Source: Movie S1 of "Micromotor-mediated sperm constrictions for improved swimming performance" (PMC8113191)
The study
The authors capture single bovine sperm cells in 3D-printed conical microcaps (20 µm long, 9 µm at the wider end), so that the beating flagellum propels the cap. They ask how the cap's load, its inner shape and a static magnetic field affect swimming.

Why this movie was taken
It compares two cap designs with the same outer size. The free rotation cap (FRC) has a wide round cavity in which the sperm head can turn; the locked rotation cap (LRC) has a narrow, flattened cavity meant to hold the flat head in place. Caps carry a thin titanium/iron coating on one side, opaque in brightfield, so they can align with a field. Four panels: FRC (top left), LRC (top right), FRC magnetic (bottom left), LRC magnetic (bottom right). The matching figure uses 5 mT; the movie label gives no strength. Greyscale transmitted light, no fluorescent marker, sperm medium at 38 °C. Printed clock 0.00 to 4.44 s, about 0.02 s per frame. No scale bar seen.

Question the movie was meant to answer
How do the capped sperm move in each of the four conditions, in path, orientation and distance covered?

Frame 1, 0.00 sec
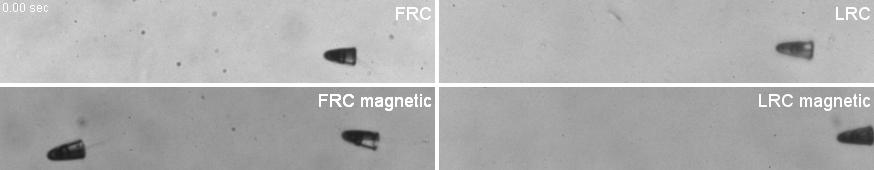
Each swimmer pairs a living motor with a passive load: a bovine sperm has its flat, paddle-shaped head lodged in a conical microcap, leaving the flagellum free to push from behind. In sperm generally, dynein motors burn ATP to slide axonemal microtubules and send bending waves toward the tail tip. At this scale viscous drag dominates, so thrust must balance drag at every instant and the cap stops almost at once if beating stops. The beat is usually not perfectly planar, and progressively swimming free bovine sperm frequently roll about their long axis [PMC8387022]. The experiment asks whether that roll passes to the cap: a round cavity (FRC) may let the head turn inside, while a flattened one (LRC) should couple head and cap. A magnetic field acts on the coated cap, not on the motor, and could hold its heading.

At 0.00 s all five caps, including two in the FRC magnetic panel, lie roughly parallel, with tapered tips facing the same way and open ends behind. Faint lines behind the leading FRC magnetic cap and the FRC cap are probably their flagella; the other tails are not resolved. The opaque coating makes uneven dark and clear areas on the caps, so later changes in this pattern could report rolling. One frame cannot show which sperm are beating.

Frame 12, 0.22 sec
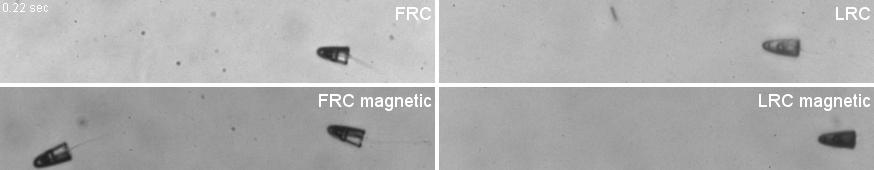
All five sperm are beating, and each pushes its cap tip-first. The flagella now show behind both FRC magnetic caps and the FRC cap, and their changing angles between frames fit bending waves. In 0.22 s the FRC cap advances about a fifth of its own length, the LRC cap and both FRC magnetic caps about a third, and the LRC magnetic cap about half. With so few cells, this could simply be variation between sperm.

The LRC magnetic cap goes from dark to showing clear windows and back to dark, while its open end swings to one side and returns. The cap is probably rolling and wobbling with the head wedged inside, though half a turn cannot be told from a full one. The coating pattern also shifts in the FRC and FRC magnetic caps, so the round cavity probably does not fully isolate the cap from the sperm's torque. The two FRC magnetic caps now tilt in opposite directions, and their clear windows lie on opposite flanks. Each cap's tilt may therefore depend on how far it has rolled, not only on the field.

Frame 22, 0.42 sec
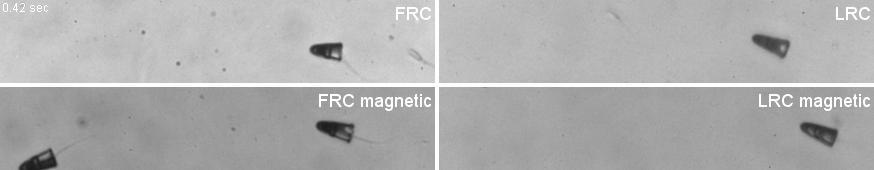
Both LRC caps are probably rolling with the beating sperm, and this roll is tied to a wobble. The LRC magnetic cap stays dark until about 0.34 s, then clear windows reappear, now along the opposite flank, as the open end swings about 20° to the opposite side from before. Tilt and coating reverse together, as they would if the cap has made half a turn. The LRC cap goes the other way, from clear to mostly dark, as it tilts. Thrust slightly off the cap's axis would produce this.

The FRC cap holds its heading and keeps its clear window, so its roll is weaker here, as a loosely held head would allow. The earlier ranking of speed persists: the LRC magnetic cap gains nearly half a cap length, the FRC cap about a fifth.

A free sperm near the FRC cap gives a useful comparison: its flat head alternates between a dark edge and a pale face, edge-on at 0.28 and again at 0.36 s. That fits rolling faster than any capped cell's cap, probably because the cap adds rotational drag.

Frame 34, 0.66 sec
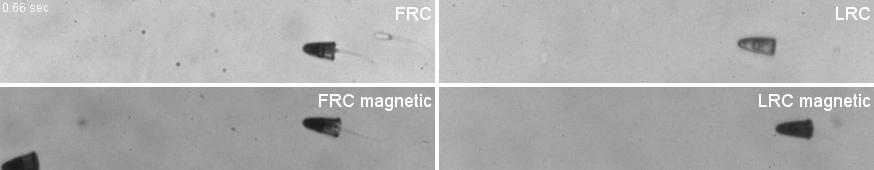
The LRC sperm keep turning their caps in repeating steps. The LRC magnetic cap shows its clear windows until about 0.56 s, then goes dark by 0.62 s as the open end swings back into line. Its last fully dark view was near 0.28 s, so a step takes roughly 0.4 s. The windows lay on one flank at 0.1 s and on the other at 0.5 s, so each step is probably half a turn; rocking through a wide angle is not yet excluded. The LRC cap also clears on alternate flanks, near 0.24 and 0.62 s, with a dark view between, and levels out as it clears.

The FRC cap still holds its heading, though its window narrows, so it is probably rolling slowly rather than not at all.

Speeds still differ: the LRC magnetic cap gains about two-thirds of a cap length and the FRC cap a fifth. The free sperm covers about a whole one, consistent with the cap's added drag. The trailing FRC magnetic cap swings slightly toward level while its leading neighbour darkens and starts to leave view.

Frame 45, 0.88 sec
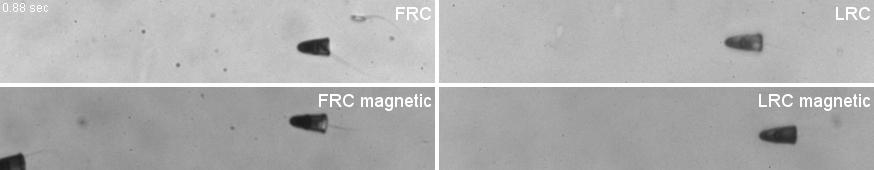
The LRC magnetic sperm carries its cap through another half-turn. The cap is dark until 0.70 s, shows its windows most clearly at 0.80 s as the open end swings to the opposite side from 0.5 s and the same side as at 0.1 s, then is nearly dark and level by 0.88 s. The windows are back on their first flank, so a full turn takes about 0.7 s; this half took nearer 0.3 s and the last 0.4 s. Tilt and coating phase recur together, as expected if an off-axis head is fixed in the cap. If the field acts mainly on the cap's long axis, it would leave roll about that axis free. The LRC cap's dark view at 0.74-0.86 s has a broad rear window, as at the start, whereas the dark view between, near 0.4 s, had a small one. Two different dark faces favour full roll over rocking.

The FRC cap's window has now almost closed while its heading barely changes, supporting slow roll. The FRC magnetic cap still in full view tilts, then comes nearer level by 0.84 s, so its heading is not rigidly held.

The LRC magnetic cap gains nearly half a cap length, the LRC and FRC magnetic caps about a third, and the FRC cap least. The free sperm turns edge-on again at 0.80 s and pale by 0.84 s, so uncapped heads still roll faster.

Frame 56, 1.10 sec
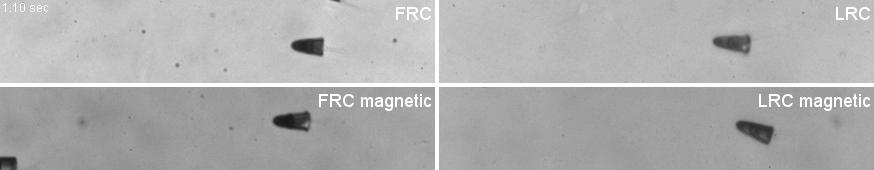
The LRC magnetic sperm turns its cap through the next half-roll. The cap stays dark until 1.02 s while the open end swings to the side opposite its last showing, and the windows return by 1.10 s along the flank last seen near 0.5 s. Tilt and coating reverse together again, so both probably turn with the cap. As the cap tilts, its tip also drifts sideways, so thrust probably follows the tilted axis and the path weaves.

The LRC cap clears by 1.00 s on the same flank as at 0.24 s, about 0.7 s earlier, tilts briefly, then darkens and levels by 1.10 s. The FRC cap stays mostly dark with little change of heading. The FRC magnetic cap rocks by several degrees as it comes level.

The free sperm near the FRC cap is edge-on at 0.96, 1.02 and 1.10 s. With two edge-on views per turn, it would roll in about 0.15 s, roughly five times as fast as the LRC magnetic cap.

The LRC magnetic cap gains about 0.6 cap length, FRC magnetic nearly half, LRC a third and FRC a sixth.

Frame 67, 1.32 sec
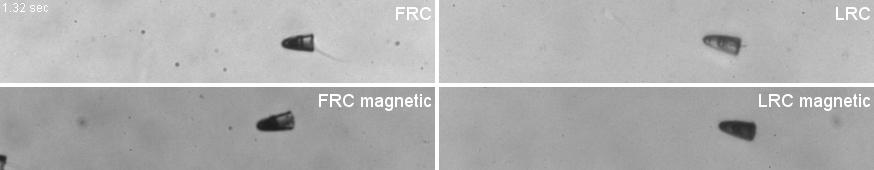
The LRC magnetic sperm completes another half-roll, and its half-turns are uneven. Its cap stays tilted with windows showing from 1.10 to 1.30 s and is dark but still tilted at 1.32 s. The windows peaked near 1.22 s, about 0.42 s after the last opening, whereas the half-turn before took about 0.3 s. Openings with the open end on this side therefore follow a slower half-turn, so roll is not driven at a constant rate. A dark stub, probably the midpiece, protrudes near mid-opening at 1.18-1.24 s, while the windows are clear. The LRC cap rocks slightly and clears again from 1.28 s, on the flank opposite its previous clearing.

The FRC cap's window reopens near its rear, along the opposite flank from the window that had almost closed by 0.88 s. That supports slow roll of the cap by half a turn. Its flagellum swings from straight behind at 1.20 s to one side at 1.24 and again at 1.32 s, so the beat is much faster than the cap's roll. The FRC magnetic cap tilts steadily as its rear clears, so round-cavity caps can also wobble.

The LRC magnetic and FRC magnetic caps each gain nearly half a cap length, the FRC cap about 0.3 and the LRC cap a quarter, so the FRC cap is no longer slowest.

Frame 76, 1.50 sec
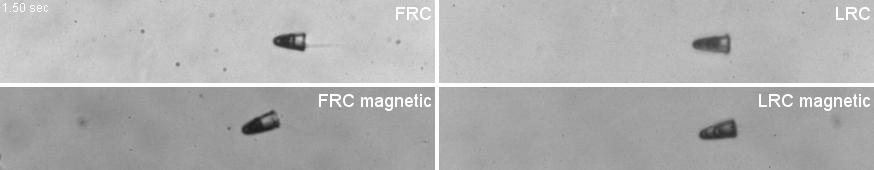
The LRC magnetic sperm swings its cap through the axis of travel, from open end to one side at 1.32 s, through level and dark at 1.36-1.38 s, to the opposite side by 1.48 s. Faint clear patches along one flank at 1.32 s disappear, and windows open along the other flank from 1.44 s. That favours full roll with a conical wobble over simple back-and-forth rocking. This half-turn is again one of the quicker ones, about 0.3 s between openings.

The LRC cap darkens from about 1.44 s but also rocks, tilted at 1.36 and 1.40 s and level at 1.38 and 1.44 s. This faster rocking is probably the flagellum's side-to-side recoil, superimposed on slower roll.

The FRC flagellum sweeps sideways and back while its cap keeps its heading and shows a wide rear window. The FRC magnetic cap keeps its clear rear, on the flank toward which its open end swings, and tilts further. As in the LRC magnetic cap, tilt and roll seem tied together here.

The LRC magnetic cap gains half a cap length, FRC magnetic 0.4, and both non-magnetic caps nearly 0.3.

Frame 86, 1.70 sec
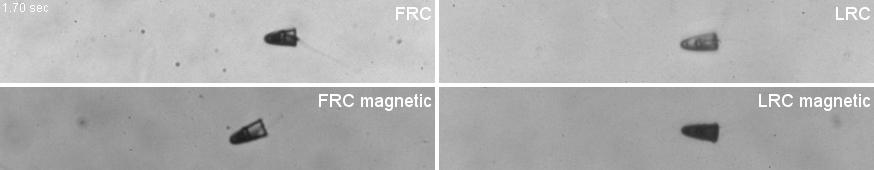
The sperm in the round-cavity caps seem to move inside them, much faster than the caps turn. The FRC magnetic cap stays tilted with its rear clear, yet a dark streak appears inside at 1.56 and 1.66 s and is fainter or gone at 1.60 s. In the FRC cap, a dark bar crosses the rear opening at 1.56 s and again at 1.70 s, with the flagellum leaving from it. Each bar lasts a single frame, so these are probably the midpiece swinging or rolling inside. They are distinct from the slow cap roll, which now begins to narrow the FRC window.

The LRC magnetic sperm instead turns the whole cap: windows are clearest at 1.54-1.56 s with a dark stub at mid-opening, close by 1.64 s, and the cap passes through level to a slight opposite tilt by 1.70 s. The LRC cap clears by 1.66-1.70 s, nearly 0.4 s after its last clearing, and still rocks faster than it rolls.

The LRC magnetic cap gains half a cap length, the others about 0.3; FRC magnetic has lost its lead over the non-magnetic caps.

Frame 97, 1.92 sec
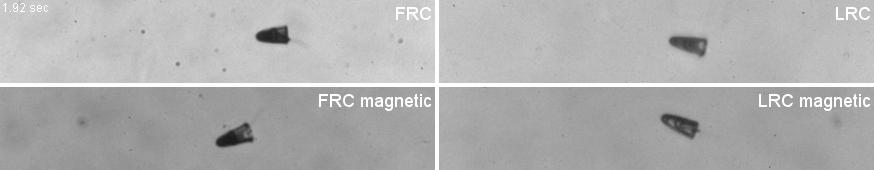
The LRC magnetic sperm again turns its cap from coated side to clear side. The cap is dark and nearly level at 1.70 s, its open end swings to one side by 1.80 s, and the windows open from 1.84 s and are wide by 1.92 s, about 0.4 s after the last peak and on the opposite flank. The cap also drifts sideways toward where its tip points, so thrust follows the tilted axis and the path weaves. A dark stub at the open end by 1.88 s is probably the midpiece. It has shown each time the cap is clear, as expected if sperm and cap turn together.

The LRC cap turns from clear to mostly dark while still rocking faster than it rolls.

The FRC flagellum swings through several angles while its cap keeps its heading, and the cap's rear window closes steadily by about 1.9 s, as slow roll would do. The FRC magnetic cap stays tilted, but its clear rear dims from 1.78 s and does not fully recover. That outlasts a passing midpiece, so slow cap roll probably contributes.

The LRC magnetic cap gains half a cap length, the others about 0.25-0.4.

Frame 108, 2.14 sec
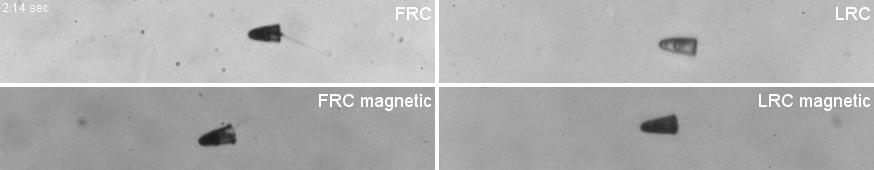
The LRC magnetic sperm rolls its cap from clear side to coated side. The windows are wide until 1.96 s, shrink by 2.00-2.04 s and are gone by 2.10 s. The cap swings through level as it darkens and reaches the opposite tilt by 2.14 s. Tilt and window flank have now reversed together through several half-turns, which fits steady roll better than wobble alone, although a one-sided coating cannot show which way the cap turns.

The LRC cap clears from 2.00 s and is level and clearest by about 2.10 s, roughly 0.4 s after its last clearing. A dark body inside it is probably the head, though the cavity wall could look similar.

The FRC cap rocks only slightly and is at its darkest near 2.05 s. Its dim rear area darkens further at 2.00 and 2.14 s, with a dark stub at the opening, and lightens between, as a midpiece moving inside would do. The FRC magnetic cap loses most of its tilt by 2.10 s, with a brief kick back at 2.14 s.

The LRC magnetic cap gains just over half a cap length, FRC magnetic nearly half, and both non-magnetic caps about a quarter.

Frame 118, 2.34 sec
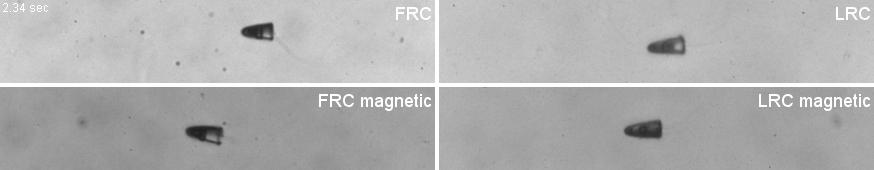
The LRC magnetic sperm carries its cap through another coated-to-clear-to-coated pass within one interval. Clear windows appear along one flank by 2.18 s, are widest at 2.24-2.28 s with a dark stub protruding, then narrow and are nearly gone by 2.34 s. This peak comes about 0.3 s after the last, which lay on the other flank with the opposite tilt, so it completes another quick half-turn. The open end swings back toward level as the windows close, keeping tilt and roll in step.

The LRC cap darkens over its front from 2.20 s but keeps a bright, broad rear window. This is probably roll exposing a different part of the coating; shadowing by the head inside is possible. It still rocks briefly at 2.24 s.

The FRC flagellum swings from one side to straight behind and back while its cap rocks only slightly and its rear window begins to reopen. The FRC magnetic cap swings through level to the opposite tilt, roughly 15° in 0.2 s, as its clear window moves to the opposite flank. A round cavity therefore does not prevent large wobble, even with a field.

The LRC magnetic cap gains just over 0.4 cap length, FRC magnetic a third, LRC about 0.3 and FRC 0.2.

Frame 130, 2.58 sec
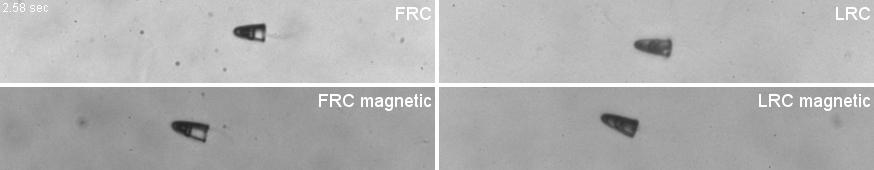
The LRC magnetic sperm repeats its half-roll. Its cap is dark by 2.38 s and swings through level to the opposite tilt by 2.46 s, and the windows then reopen along the flank on that side and widen until 2.58 s. The tip drifts sideways about a third of a cap length, following the tilted axis; the field leaves this weave in place.

The LRC cap clears fully by 2.46-2.50 s, nearly 0.4 s after its last clearing, then darkens and tilts. A dark line runs from its cavity along the flagellum's axis, probably the midpiece, so the sperm lies near the cap's axis.

The FRC magnetic cap stays tilted, but its rear window narrows at 2.42 and 2.54 s and reopens between, faster than the locked caps roll, probably as the sperm moves inside. The FRC window widens and lasts, now on the flank opposite its 1.5 s opening and the same as at the start, consistent with one slow full roll of the cap in a little over 2 s, while the cap rocks briefly.

The LRC magnetic cap gains 0.6 cap length, FRC magnetic 0.4, LRC 0.35 and FRC a quarter.

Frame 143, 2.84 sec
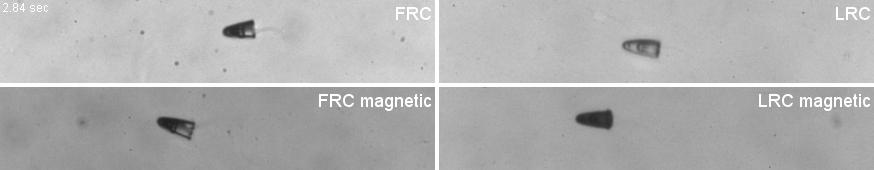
The LRC magnetic sperm turns its cap from clear side to coated side again. The windows are widest at 2.66-2.72 s, with a dark stub, probably the midpiece, leaving the open end at 2.62-2.66 s. They shrink by 2.76 s and are gone by 2.80 s, about 0.42 s after the last dark phase, so the roll rate still varies. The tilt relaxes as the coating turns into view, and the cap is nearly level by 2.84 s.

The LRC cap stays mostly dark until 2.72 s, then clears from one flank across its width by 2.80-2.84 s, about 0.35 s after its last clearing. That sweep fits roll of cap and sperm together.

The FRC flagellum swings to one side at 2.72 and 2.80 s, lying straight behind between, while the cap tilts only slightly and its rear window slowly narrows. The FRC magnetic cap stays tilted throughout, so its wobble is slower than the locked cap's.

The LRC magnetic cap gains nearly 0.7 cap length, the others about 0.3-0.35.

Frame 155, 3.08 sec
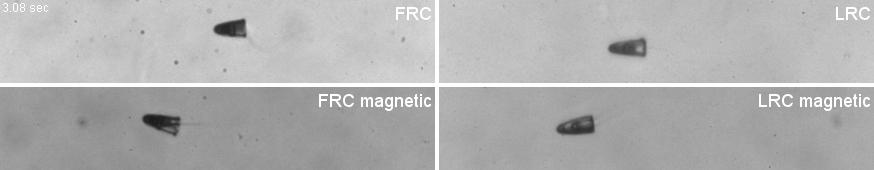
The LRC magnetic sperm makes another pass from coated to clear, but now tilts its cap the opposite way. The cap is dark and level until 2.88 s, its open end swings aside by 2.92 s, and the windows are widest at 3.00-3.04 s, about 0.35 s after the last peak. At 3.04 s a dark stub, probably the midpiece, protrudes. The tip drifts about a quarter cap length opposite to its last drift, so thrust still follows the tilted axis.

The LRC cap darkens at the front but keeps a bright rear window from 2.96 s, a view last seen two clearings earlier, near 2.20 s. An opaque coating looks dark whether facing up or down, so two clearings make one full roll, which takes about 0.75 s.

The FRC flagellum keeps swinging while its cap darkens and barely turns, fitting slow roll. The FRC magnetic cap stays tilted.

The LRC magnetic cap gains half a cap length, FRC magnetic 0.4, LRC 0.35 and FRC 0.3.

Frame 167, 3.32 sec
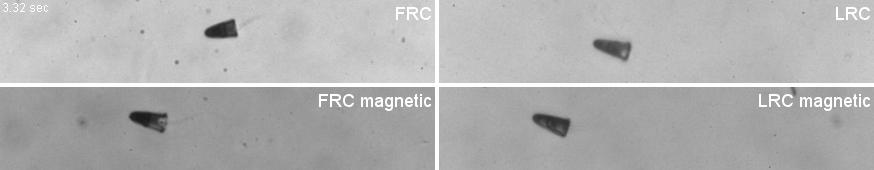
The LRC magnetic sperm turns its cap through about half a roll, reversing both tilt and coating. Its windows close by 3.16 s as the cap passes through level. The open end then swings to the opposite side by 3.20-3.24 s while the cap is still dark, and windows reopen along the other flank by 3.28-3.32 s. Openings keep alternating tilt in this way, so a full roll spans two openings, about 0.7 s here too. The tip drifts back about a third of a cap length, so successive tilts largely cancel and the path weaves forward.

The LRC cap is clearest at 3.20-3.24 s, about 0.4 s after its last clearing, then darkens and tilts.

The FRC flagellum swings to both sides while its cap stays dark, rolled coating-on, and tilts slightly. The FRC magnetic cap rocks a few degrees nearer level at 3.24 s as its rear window dims, then recovers.

The LRC magnetic cap gains 0.6 cap length, LRC and FRC magnetic nearly 0.4, and FRC 0.3.

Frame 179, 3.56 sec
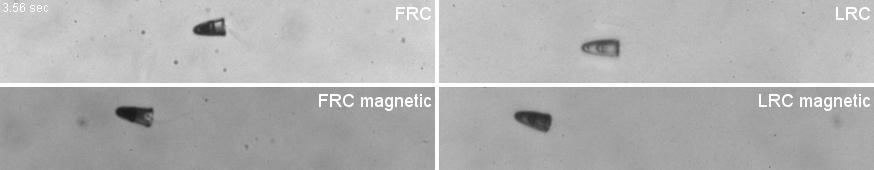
The LRC magnetic sperm turns its cap from clear side to coated side. The windows widen along one flank, stay clear from about 3.44 to 3.52 s and have almost closed by 3.56 s, about 0.4 s after their last closing, as the tilt relaxes. The dark stub at 3.40-3.48 s, probably the midpiece, leaves near the middle of the open end. The LRC cap stays mostly dark until 3.44 s, then clears by 3.56 s, about 0.35 s after its last clearing.

The FRC magnetic flagellum swings to one side at 3.36 and 3.48 s and to the other at 3.32 and 3.44 s. Its cap rocks by a few degrees in the same interval, as recoil against the beat would produce. This fast rocking rides on the cap's slower and larger wobble.

The FRC cap's rear window reopens by 3.48 s along the opposite flank, roughly 1.2 s after its previous reopening. One full roll would then take about 2.3 s, about a third as fast as the locked caps.

The LRC magnetic cap gains half a cap length, the others about 0.35.

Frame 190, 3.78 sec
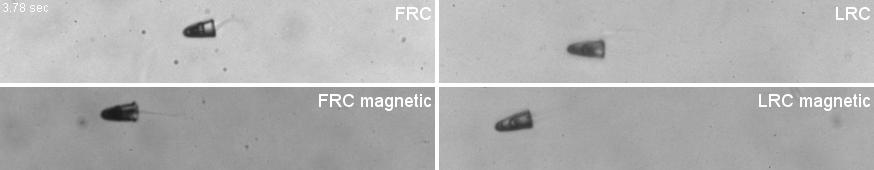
The LRC sperm gives the best support yet for a full roll of about 0.7 s. Its cap is clear until 3.60 s, then its front darkens while a bright rear window remains at 3.68-3.74 s. That distinctive view was last seen near 2.20 and 2.96 s, so it recurs about every 0.75 s, as expected if cap and sperm turn together.

The LRC magnetic sperm makes the matching half-roll. Faint windows at 3.56 s disappear by 3.60 s. The cap passes through level while dark, tilts oppositely by 3.68 s, and opens windows along the other flank, wide by 3.78 s. Its tip drifts sideways about 0.4 cap length, reversing its last drift.

The FRC flagellum alternates sides roughly every 0.04 s, while its cap window stays open. The true beat may be faster: two free bull sperm in other work beat at about 24 and 26 Hz [PMC6199306], close to the limit of this sampling. A dark bar crosses the FRC window at 3.60 s, probably the midpiece. The FRC magnetic cap comes level between 3.70 and 3.74 s as its slow wobble reverses, with fast recoil on top.

The LRC magnetic cap gains half a cap length, FRC magnetic and LRC 0.4, and FRC 0.3.

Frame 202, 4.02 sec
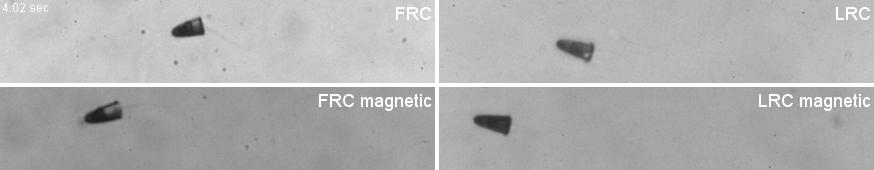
The round-cavity sperm moves faster than the cap around it. The FRC cap's tilt changes only slightly, yet a dark bar lies in its rear window at 3.82, 3.90 and, less clearly, 3.98 s, on alternating sides, and is gone between. The tail also changes sides, so the bar is probably the midpiece swinging with the beat or rolling inside. Alternation every 0.08 s matches the interval at which the free sperm turned edge-on, so this head may roll about as fast as an uncapped one, though sampling is coarse. The FRC magnetic cap swings from near level at 3.82 s to a tilt of about 15° by 4.02 s, a slower wobble than its beat recoil.

The LRC magnetic sperm turns its whole cap: windows stay clear until 3.86 s and fade by 3.90-3.94 s, then the cap passes level into the opposite tilt by 4.02 s. The LRC cap is clearest near 3.90 s, about 0.35 s after its last clearing, then darkens and tilts. A free sperm lies close behind it; its flat head turns edge-on, as a short dark rod, at 3.82 and 3.98 s and is pale between, so it is rolling too.

LRC magnetic gains nearly 0.6 cap length, FRC magnetic 0.4, and both non-magnetic caps 0.3.

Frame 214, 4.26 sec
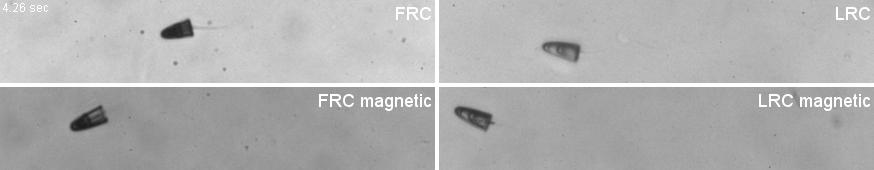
The LRC magnetic sperm makes another half-roll, bringing its cap from coated to clear side. The cap is dark and already tilted at 4.02-4.06 s. Windows then open along one flank from 4.10 s and are wide by 4.18-4.26 s, about 0.4 s after their last showing and with the opposite tilt. This fits a full roll spanning two openings. The tip drifts sideways about 0.3 cap length, so the path still weaves under the field. A dark stub, probably the midpiece, leaves near mid-opening from 4.22 s.

The LRC cap clears by 4.18-4.26 s, about 0.35 s after its last clearing, with a dark stub at its own opening. The free sperm behind it, now farther from the cap, turns edge-on again at 4.16-4.18 s.

The FRC flagellum changes sides repeatedly until 4.18 s while its cap's window slowly darkens, roughly a second after its previous closure, so this cap rolls slowly. The cap's heading has also turned a few degrees further from its earlier line. The FRC magnetic cap briefly levels at 4.06 s, then tilts to about 20°, so its slow wobble continues.

LRC magnetic gains half a cap length, LRC and FRC magnetic 0.4, and FRC 0.3.

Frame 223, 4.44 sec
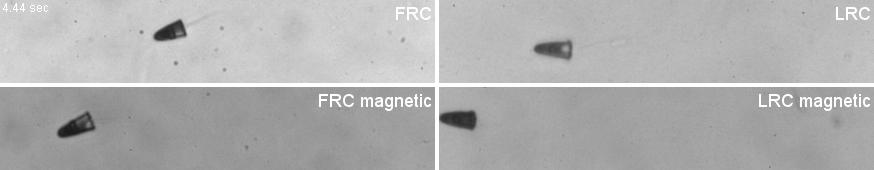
The LRC sperm repeats its distinctive view on schedule: the cap is clear until 4.28 s, darkens at the front, and shows the bright rear window again by 4.40-4.44 s. Earlier showings were near 2.20, 2.96 and 3.70 s, so a full roll of about 0.7 s is now well supported. The LRC magnetic sperm turns from clear to coated: its windows shrink from 4.32 s and are gone by 4.44 s, as the tilt relaxes almost to level.

The FRC flagellum changes sides between 4.36, 4.38 and 4.44 s while its cap barely turns. Its rear window begins to reopen along the flank opposite its last opening, the next half-turn of its slow roll. The FRC magnetic cap stays tilted by about 20°, with its clear window on the flank toward which the open end points.

Over the whole movie LRC magnetic covered about ten and a half cap lengths (roughly 210 µm), more than twice the FRC distance, with the others between. With so few cells, sperm vigour could explain this ranking; the difference in cap roll, about 0.7 s per turn in the locked caps against more than 2 s in FRC, is the clearer design effect.

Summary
Each bovine sperm is a dynein-driven motor pushing a passive cap by its open end, with thrust balanced by viscous drag. All caps advanced tip-first throughout 0.00-4.44 s. Every fully tracked cap rolled, but at very different rates. Both locked caps turned once in about 0.74 s: their clear windows opened on alternate flanks every half-turn, and the LRC cap repeated a distinctive view near 2.20, 2.96, 3.70 and 4.40 s. A dark stub, probably the midpiece, recurred at the opening in the clear phases, as expected if head and cap turn as one.

The round-cavity caps turned about three times more slowly, in roughly 2.3 s (FRC) and 2.6 s (FRC magnetic). Inside the FRC opening the midpiece flashed as a dark bar about every 0.075 s, often on alternating sides (0.30-0.66 and 3.82-3.98 s). The sperm therefore probably rolled or swung within a cap that followed only slowly. The leading FRC magnetic cap left view by about 1.45 s. Free sperm near the FRC and LRC caps also rolled.

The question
The movie answers this partly. From 0.00 to 4.44 s, taking a cap as 20 µm, FRC travelled about 92 µm, LRC 130, FRC magnetic 153 and LRC magnetic 213 (roughly 4.6, 6.5, 7.7 and 10.7 cap lengths), or 21, 29, 34 and 49 µm/s. The FRC cap looks about 15% shorter than the others, perhaps because it is pitched out of the plane, so its distance is least certain.

FRC had the least wobble but its path bent by about 20°, and its cap turned by a similar angle. LRC rolled, wobbled and rocked with the beat, yet ended almost on its starting line without a field. LRC magnetic swung between about +13° and -23° once per roll and wove about a nearly straight line. FRC magnetic swung between about +24° and -16° over 2.6-2.8 s, about a mean heading it kept to within roughly 10°. With one fully tracked sperm per condition, field and design effects on speed or straightness cannot be separated from sperm vigour.

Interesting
1. The locked caps rolled in 0.74 s, against about 0.15 s for the free sperm near the FRC cap, which turned edge-on every 0.075 s. Rotational drag of the cap may slow the roll while thrust continues. I am sure of the locked rate, moderately of the free one. Filming the same sperm before and after capture at several hundred frames per second, with caps of different diameter, would test this.

2. In both magnetic caps tilt reversed as the clear windows changed flank; in LRC magnetic the two stayed in step. The FRC cap without a field showed no such link. If the coating's magnetic axis is oblique to the cap, a field that holds this axis would make a rolling cap trace a cone, so the tilts need not mean a weak hold. Off-axis thrust could do the same, and LRC wobbled once per roll without a field. I am fairly sure of the link, not its cause. Filming one cap with the field on and off while tracking roll would decide.

3. The FRC midpiece flashed at the same interval as the free sperm's edge-on views, although its cap took about 2.3 s per turn. The head may slip inside at nearly its free rolling rate, passing only a little torque to the cap. Slip is likely, but at 50 frames per second a planar beat could look similar. Fluorescently labelled heads and midpieces in transparent caps would distinguish them.

